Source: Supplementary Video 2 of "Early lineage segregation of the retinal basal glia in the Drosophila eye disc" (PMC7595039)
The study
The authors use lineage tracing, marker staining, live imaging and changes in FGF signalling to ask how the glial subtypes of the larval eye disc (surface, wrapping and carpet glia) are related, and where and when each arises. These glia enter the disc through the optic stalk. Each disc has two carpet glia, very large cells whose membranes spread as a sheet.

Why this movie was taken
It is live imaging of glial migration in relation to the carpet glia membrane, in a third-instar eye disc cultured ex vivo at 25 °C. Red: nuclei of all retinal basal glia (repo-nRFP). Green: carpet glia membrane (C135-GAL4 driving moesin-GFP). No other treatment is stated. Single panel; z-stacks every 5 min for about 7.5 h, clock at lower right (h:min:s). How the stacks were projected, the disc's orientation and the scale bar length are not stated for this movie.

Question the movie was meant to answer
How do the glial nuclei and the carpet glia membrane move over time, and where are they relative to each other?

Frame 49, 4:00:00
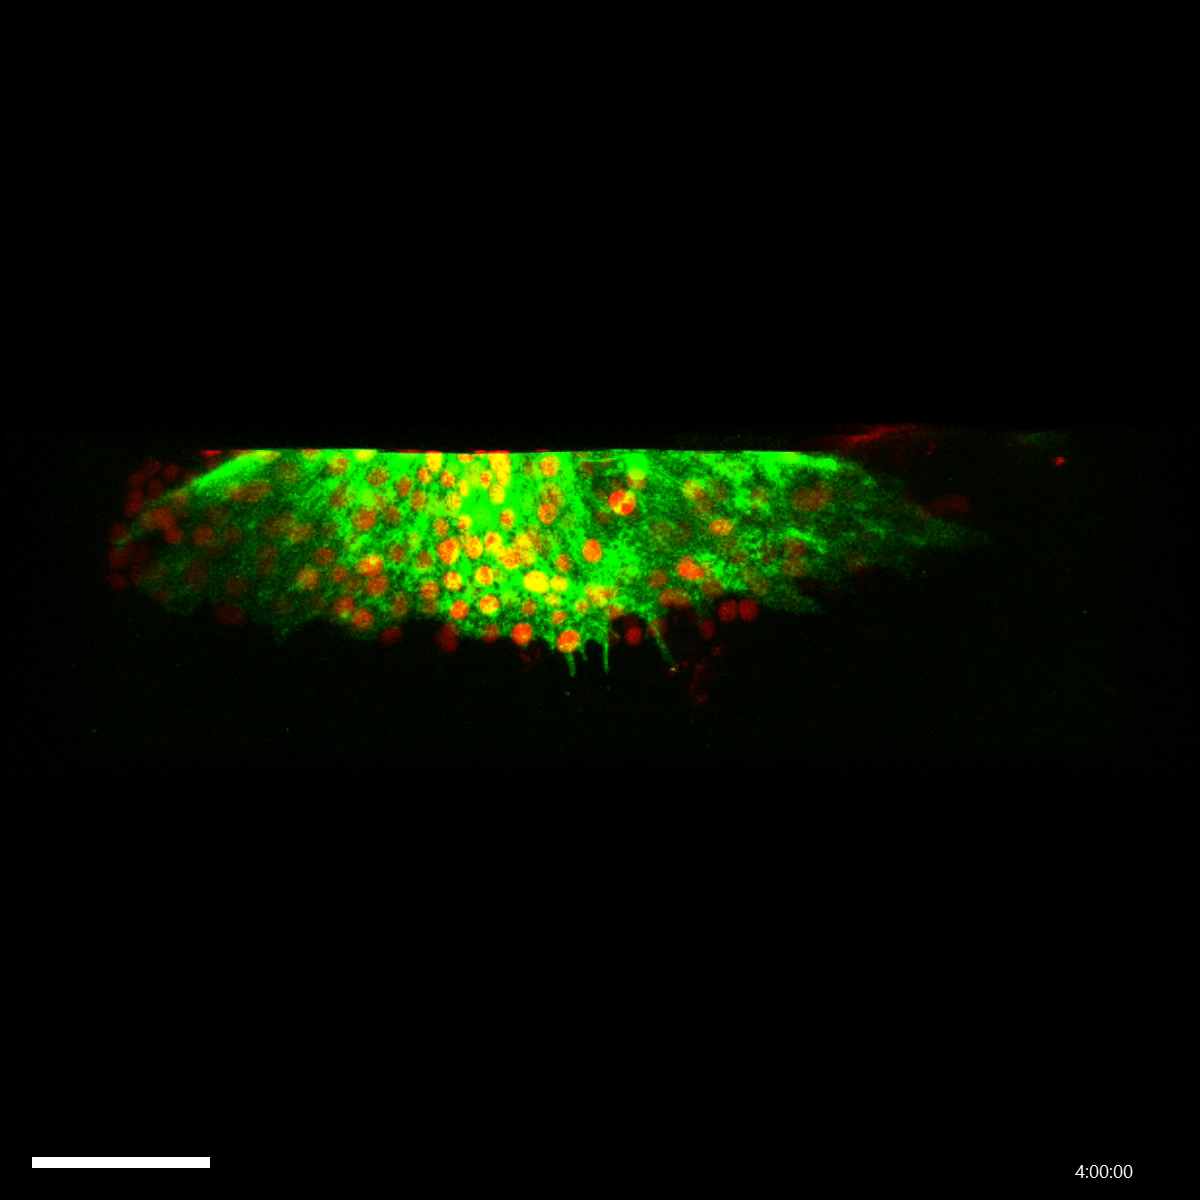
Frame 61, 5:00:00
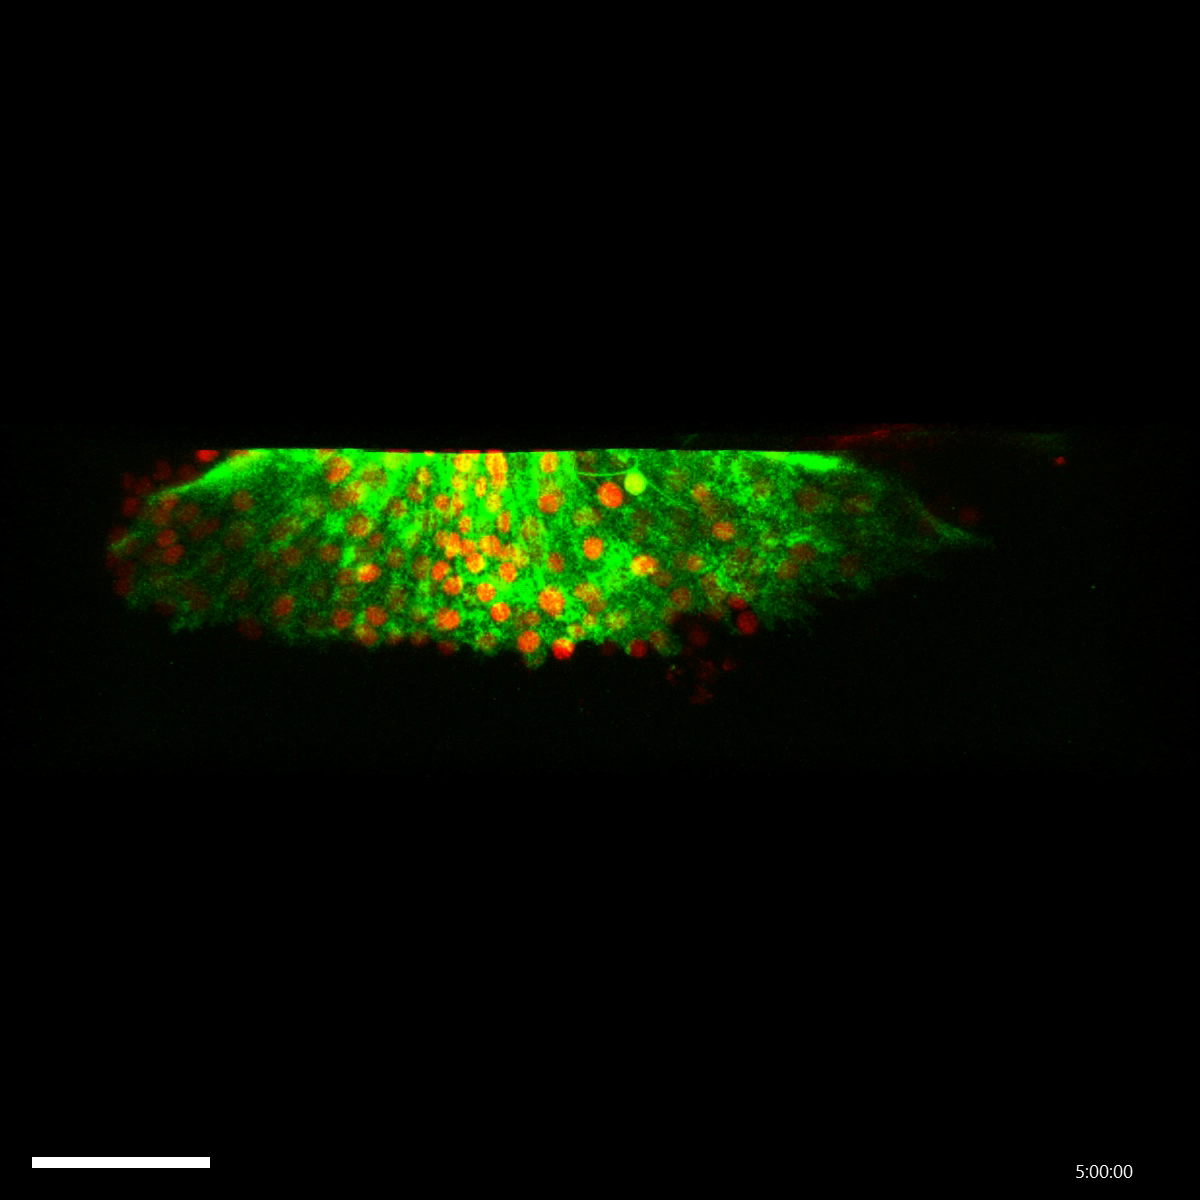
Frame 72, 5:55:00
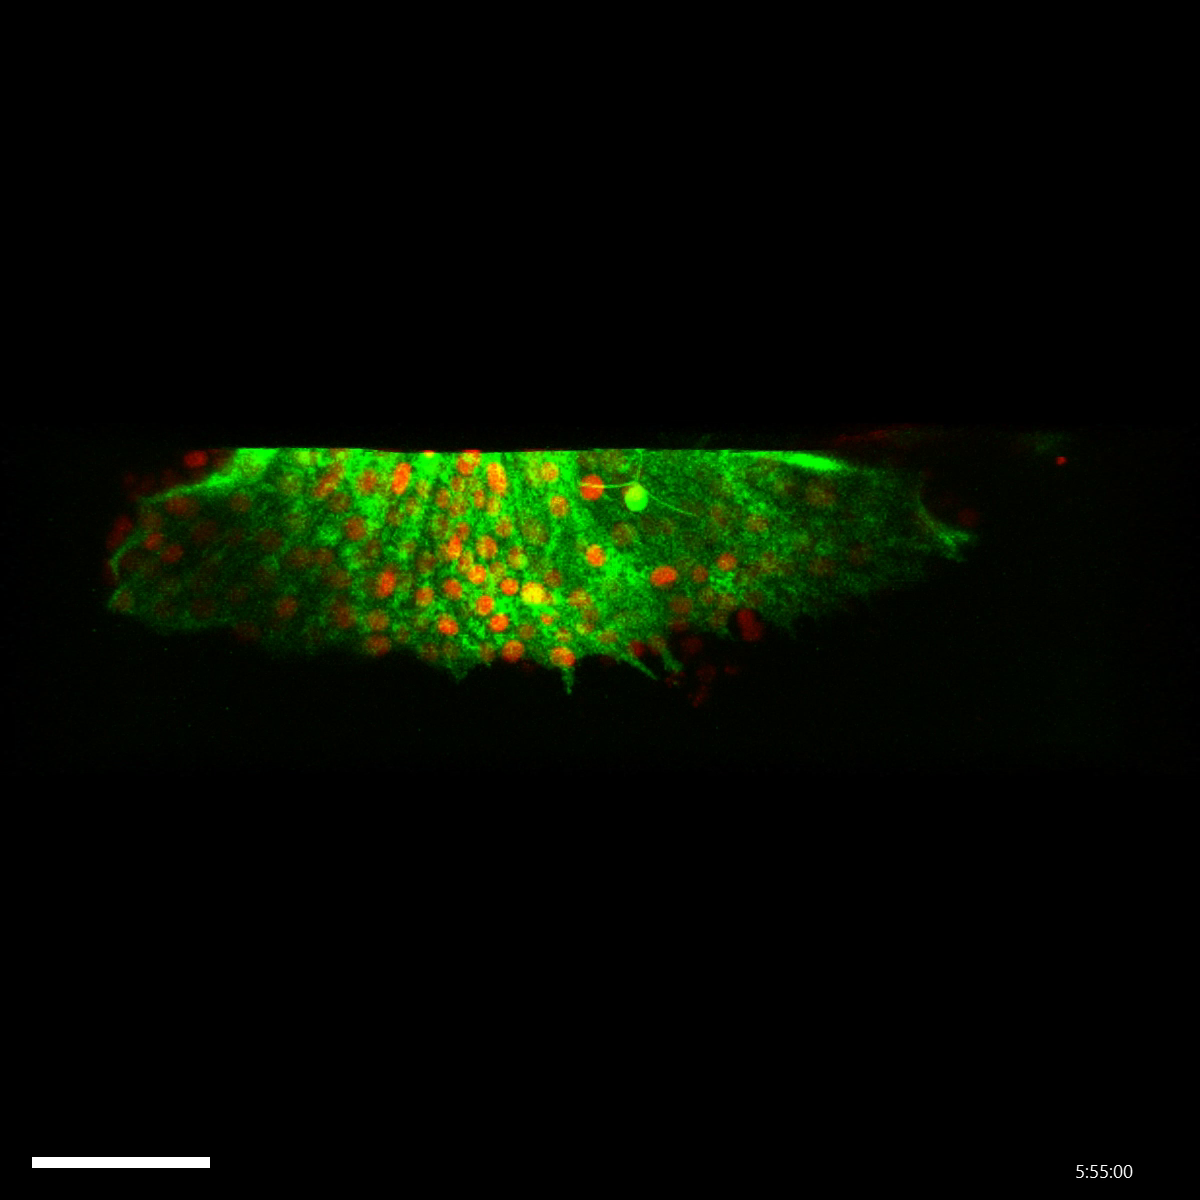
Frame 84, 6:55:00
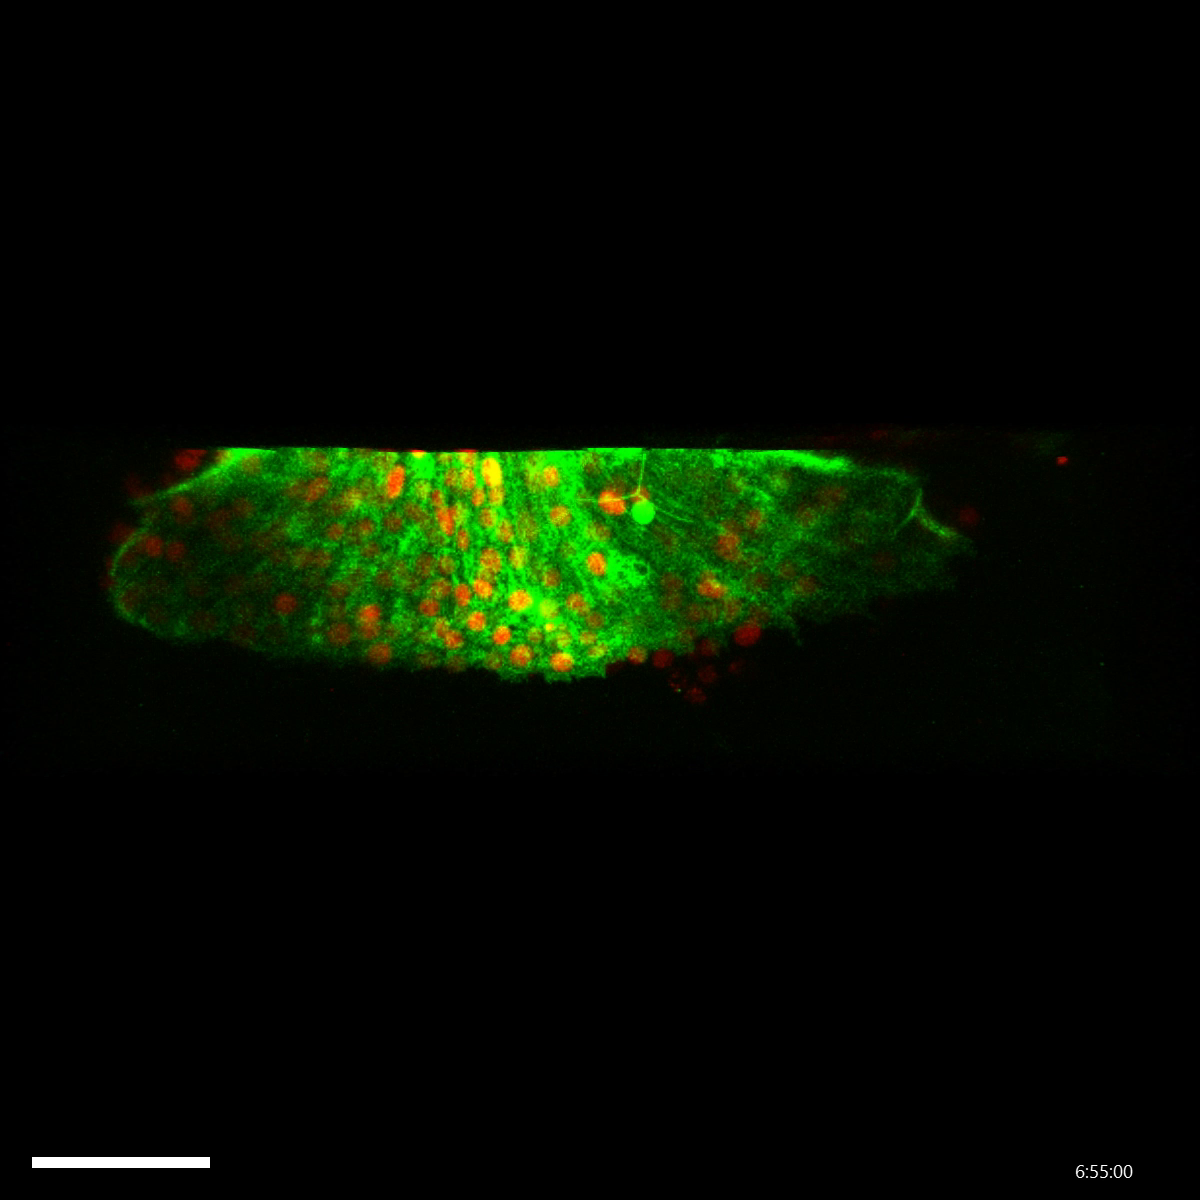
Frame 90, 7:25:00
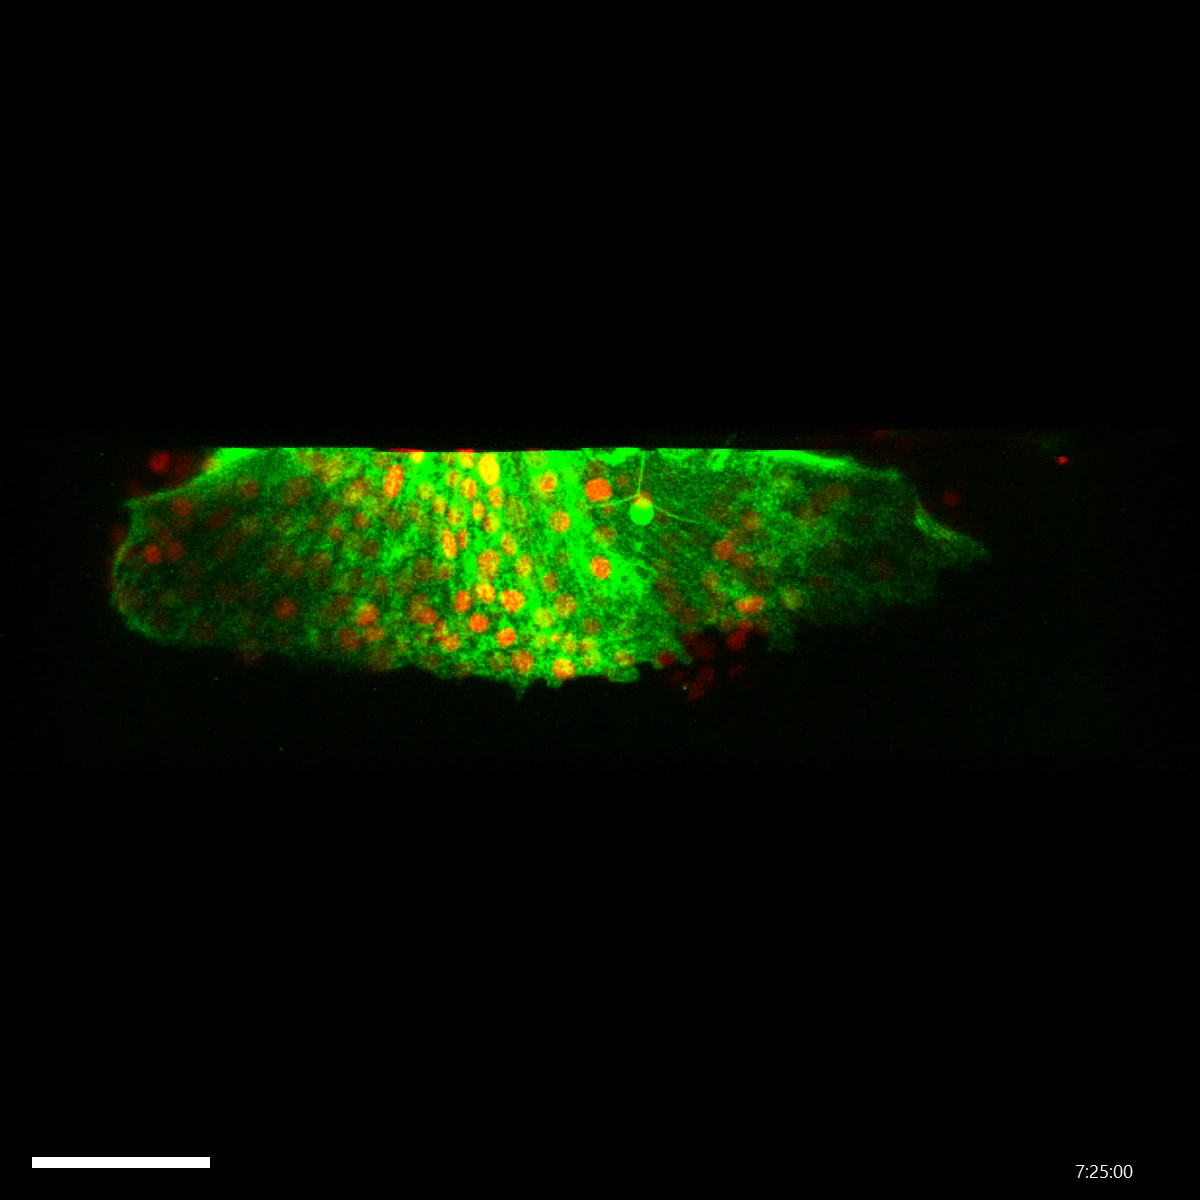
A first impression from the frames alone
A round moesin-GFP-bright cell body moves forward and comes to hang by a short stalk from a branch point of thin, long-lived processes. Seen: a smooth, round, GFP-bright body is clear by about 4:25 and moves forward by about one to two nuclear diameters by 7:25. Early, a thin process runs sideways from it. From about 6:30 the body sits ahead of a branch point behind it, joined by a short stalk, while fine straight fibres run outward over the dim part of the sheet. These fibres last for hours, whereas carpet probes last tens of minutes. Established: many insect neurons are unipolar, with the soma on a stalk, and the larval photoreceptor (Bolwig) nerve crosses the eye disc toward the stalk. Inference: this may be a stray or undescribed neuron, or another C135-GAL4 cell moving its soma along a fixed fibre. A rounded glial cell on retraction fibres, or a dying cell, could look similar. If C135-GAL4 labels a second cell type, some GFP assigned to carpet membrane would need to be reassigned.

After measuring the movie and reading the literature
A green body on three threads among glia
In one cultured fly eye disc, a single small round body bright in the green meant for carpet glia, with little or no pan-glial red of its own, drifts forward together with three thin, long-lasting threads, but whether it is a cell, and of what kind, cannot be told from this projection.

First, what could not be tested: the movie is a projection of one disc, with no depth, no cell-type or death marker, and no second movie with this driver. The count is one body in one of one C135 movie. Its identity, and any claim about what C135-GAL4 labels in general, is untested.

What is seen is clear. A small, smooth, round body, saturated in moesin-GFP and about one nuclear diameter across, is joined to three fine threads. It does not arise at frame 46; it is already cut by the rear edge of the view from about frames 36-40 and slides in. The threads last for up to 3.5 h.

The motion differs from the first reading. Between frames 53 and 89 the body advances 41 px, about two nuclear diameters, while the branch point advances 34 px. Only 7-9 px is stalk lengthening, done by about 5:50. So body and threads travel together; it is not a soma moving along a fixed thread. The figure also deforms, its right thread moving less than its left.

Does it slide past the tissue? The evidence is mixed. The dim sheet to its right hardly moves by image correlation, but the window below the body moves at a similar speed, nuclei drift forward too, and the method reads zero for the figure itself in its last block. A separate layer is only a guess.

Is it glial? Its red falls to 6 grey levels while green is saturated, against 63 for the dimmest of 13 measured nuclei. Yet red of 14-54 appears in many late frames and a faint red disc overlaps it at frames 72-74 and 82, perhaps from neighbours. Repo-negative is likely, not shown.

The best reading is a small cell with three processes (0.55). A hemocyte is plausible because hemocytes occur in eye discs, but no changing protrusions are seen. A neuron fits the offset soma and steady threads, but nothing marks it as one. A dying cell or membrane bleb on taut threads (0.3) would need no second GFP-positive cell type at all.

The source paper does not mention it in the passages read, and its two figures of C135 discs, Fig. 5E and Supplementary Fig. 3, show no equivalent. The nearest opened paper, PMC5042436, used the same preparation and may even contain this recording; it describes only frontal protrusions and extension in the passages read. What is new is one unexplained body. The unprojected stack and stained C135>GFP discs (Elav, HRP, hemocyte marker, cleaved caspase) would settle it.

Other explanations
(1) Dying or rounded cell, or anucleate bleb of carpet membrane, on taut threads: 0.3. For: near-perfect sphere, no clear nucleus, near-equal angles, GFP inherited from the carpet needs no second cell type. Against: stable size and brightness for over 3 h, no fragmentation, threads meet beside the body and not on it. Test: caspase stain, DNA stain; not possible here. 
(2) Hemocyte (within the best reading): 0.25. For: the supplement and an atlas place hemocytes in eye discs. Against: no ruffling or changing protrusions at 5 min; C135 expression in hemocytes not found. 
(3) Neuron (within the best reading): 0.2. For: soma offset from a branch, steady thin threads. Against: no marker, no printed match. 
(4) Soma moving along a fixed thread, as first proposed: 0.03. Against: branch point advances 34 of 41 px. 
(5) Fold of the carpet or projection coincidence: 0.05. Against: the figure shifts coherently for hours. 
(6) Weakly Repo-positive glial cell, or one whose nucleus is the red one at the branch point: 0.07. For: faint red at f72-86; a red nucleus sits at the branch point from f74. Against: red falls to 6; that nucleus was passed by the body earlier, though its track has poor links.

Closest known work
Nearest: PMC5042436 (opened, passages). Same: C135>Moesin-GFP eye disc with Repo nuclei, 7.5 h culture (S10 Movie, perhaps the same recording; inference, movie not seen). It reports frontal protrusions, 21.7 um extension and calls C135 carpet-specific. Different and left as new: this one round body on three threads, not mentioned in the passages returned. 
PMC6449730 (opened): C135 profiling of whole eye discs; no such cell in passages. 
PMC6107658 (opened): C135 used to kill carpet glia; none in passages. 
PMC7237818 (opened): atlas with a hemocyte cluster; no C135 or shape. 
PMC5796731 (opened): carpet cells enter through the stalk; none. 
PMC9641648 (opened): no match for eye disc or neuron. 
PMC7371875, PMC12803228 (search abstracts only): macrophages attach to overgrown discs. PMC5607902 could not be opened.

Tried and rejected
Emergence at f46: rejected, body cut by view edge from about f36-40. Soma moving along a fixed thread: rejected. A bright nucleus of its own: disfavoured, but faint red remains. Drift with tissue: not excluded, since nuclei and the window below also move forward. Traces at x=590 and 605 lost the thread and were dropped. Absolute size: scale bar length not stated; calibrating on the front advance (about 90-110 px across most of the width, 53 px or less at some positions) was too uncertain. First phase-correlation run failed on a software argument, as did the first front measurement; both were rerun. Literature searches found no match.

